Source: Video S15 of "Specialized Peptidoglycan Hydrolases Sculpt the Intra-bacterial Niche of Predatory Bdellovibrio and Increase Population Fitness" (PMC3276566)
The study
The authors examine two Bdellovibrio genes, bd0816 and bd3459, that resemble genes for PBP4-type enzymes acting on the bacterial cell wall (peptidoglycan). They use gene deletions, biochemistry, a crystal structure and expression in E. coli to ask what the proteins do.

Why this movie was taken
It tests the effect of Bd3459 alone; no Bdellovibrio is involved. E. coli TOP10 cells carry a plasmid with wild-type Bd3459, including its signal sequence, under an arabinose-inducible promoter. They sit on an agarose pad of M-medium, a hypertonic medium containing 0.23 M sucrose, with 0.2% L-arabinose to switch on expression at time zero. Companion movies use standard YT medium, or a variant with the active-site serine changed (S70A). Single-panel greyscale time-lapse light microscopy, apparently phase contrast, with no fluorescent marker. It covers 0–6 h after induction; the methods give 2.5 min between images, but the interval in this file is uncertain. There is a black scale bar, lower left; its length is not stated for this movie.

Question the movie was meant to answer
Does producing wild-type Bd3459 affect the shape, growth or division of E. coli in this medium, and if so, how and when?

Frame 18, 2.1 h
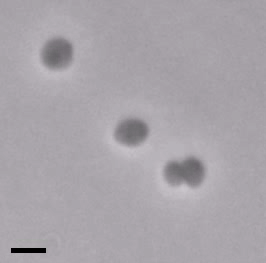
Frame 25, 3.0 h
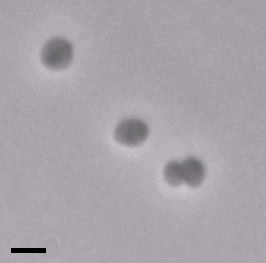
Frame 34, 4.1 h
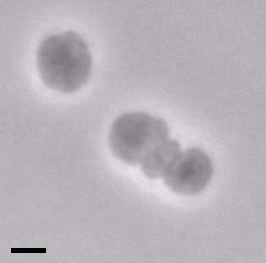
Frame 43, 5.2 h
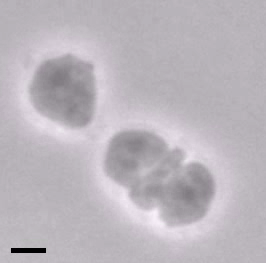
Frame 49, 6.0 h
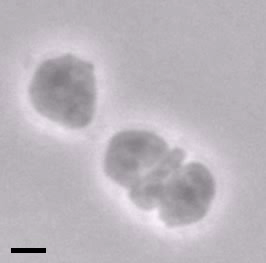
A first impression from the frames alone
Possible pinching-off of an extra compartment in the cluster, resembling wall-independent (L-form-like) scission. Seen: at 3.2 h the region holds three smooth bodies (the middle cell and the two paired cells). At 4.1 h the middle cell has a pale lobe facing the pair, and a two-part pale body lies between the large cells. At 5.2 h the middle cell looks convex and trimmed, and the intervening strip has at least two or three segments (a small knob at one end, a central piece, a broader lobe at the other) with bright lines between some of them. The notes assign the whole strip to the smaller paired cell, but part of it could be the former lobe of the middle cell, separated or nearly so. Known: wall-deficient bacteria can multiply by blebbing and scission, driven by excess membrane, without a normal septum. Inference: if the compartments are separate, Bd3459-treated cells divide irregularly instead of not at all, which bears on the division question. Overlap, folding and contact halos could give the same look.

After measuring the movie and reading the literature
Crowded swollen bacteria; no pinching-off is shown
In one cluster of E. coli swollen by a Bdellovibrio wall-cutting enzyme, a pale piece between two large cells is most simply the smallest original cell squeezed by its neighbours; it gains internal bright lines in the last picture, but with one picture per hour and no membrane marker a wall-free division is neither shown nor ruled out.

The decisive test, whether the pieces are separate, cannot be run: no membrane, DNA or continuity marker exists, and the 2.5 min series is not in the file.

Bd3459 cuts peptide cross-links in the E. coli wall. In sucrose medium the cells should swell rather than burst, and the question is whether one then sheds a compartment. The file holds seven pictures, each repeated, about one per hour by comparison with Fig. 6C. The finding rests on one cluster at about 4, 5 and 6 h.

The shapes are real. At 5 h the middle cell has a pale lobe and a pale body lies beside it; at 6 h the middle cell is convex and the strip has a knob, slab and lower lobe. The printed panel shows them too.

Loss of the lobe is not supported, for the one cell available. Middle-cell area is about 1913-1963 pixels with the lobe at 5 h. At 6 h it is 2108-2209 in 6 of 9 settings and 1701, lower, in the strictest 3 of 9. After aligning the cell, at most 2% of the lobe falls in the strip in all 9 settings; 98% remains within the cell in 6 and 68% in 3. Other alignments put 6-20% in the strip.

The strip is open. Its internal lines score 0.39 and 0.52 on a scale where 1 is background, against 0.26 along the strip at 5 h and a maximum of 0.36 in the isolated cell at 6 h. Crowded S70A cells give 0.20-0.53. This goes against a wholly plain single cell. But the known pair at 0-4 h scores only 0.02-0.07, so line strength does not read out separation, and folds, overlap and halos remain. I still favour the small paired cell squeezed by its neighbours; that descent is inferred from one jump.

By eye, none of three other movies shows scission, but none repeats this condition. The paper says these cells fail to septate, widen, become irregular and later lyse, perhaps as the pad dries. Fig. S8 only confirms expression. The nearest opened paper, PMC7991099, already shows wall-deficient E. coli dividing at random positions under a low ceiling.

Conclusion: crowded, irregular swelling, already in the paper's figure and caption. Subdivision of the strip is possible at about 10%, from one strip in one picture; its cause is untested.

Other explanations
1. The strip (small cell) becomes partly or wholly subdivided by wall-independent scission: about 12%. For: internal lines 0.39 and 0.52, absent at that strength at 5 h (0.26), comparable with contacts between crowded S70A cells. Against: 1 strip in 1 picture, bordered on both sides by halos; overlap or folding can give lines; no test of continuity.
2. The middle cell's lobe detached and joined the strip: about 5%. For: from 5 to 6 h the strip area rises more (about x1.4-2) than the middle cell's (x1.08), one shift puts 20% of the lobe in the strip, and 3 of 9 settings lower the middle area. Against: at most 2% in the strip after local alignment; the whole cluster also slowed to x1.14.
3. Early lysis, loss of turgor or pad drying with wrinkled envelopes as the main cause of the lines: about 8%. For: pale patchy interiors, authors' mention of later lysis and drying. Against: area still rises to 6 h. Untested.

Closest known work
Nearest: PMC7991099 (opened by passages): wall-deficient E. coli made with penicillin G in hypertonic medium under a 0.7 µm ceiling became amoeboid and divided at random positions; at 1.1 µm they became large spheres and did not divide. Same: wall-weakened E. coli, osmotic support, irregular enlargement. Differs: drug inhibition, microfluidics, images every 10 min, division followed. Left as new: only the unproven possibility of subdivision caused by a cross-link-cutting endopeptidase.
PMC4244569 (opened by passages): E. coli L-forms made with fosfomycin proliferate by blebbing, tubulation and scission without FtsZ; here no proliferation is shown.
PMC4686830 (opened): Bd3459 in E. coli gives rounding, swelling and bursting, reduced by Bd3460; passages read mention no scission.
PMC11589767 (not opened; abstract): irregular E. coli L-forms converted to ovals by FtsZ-dependent division.

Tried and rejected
Whole-frame registration from 5 to 6 h failed; left, middle and far-end cells needed different shifts (27,-8; 20,-6; 16,3), so the cluster deforms. The first watershed missed the knob and was redone. Small-cell area at 4 h was unstable (404 px or 1-9 px), so it is not evidence of descent. Ridge filter failed to run and was replaced by the line-strength measure. That measure breaks down where a chord leaves the cells or a control lies on bright background (values above 1 in S13, one S14 line and one middle-cell chord), so S13 lines serve only as qualitative controls; it also missed the known 0-4 h pair boundary. An earlier wording, that the bright lines come close to background, holds for the strip's borders, less for its internal lines. Literature searches returned no paper on scission of Bd3459-expressing E. coli; they cover open titles and abstracts only.

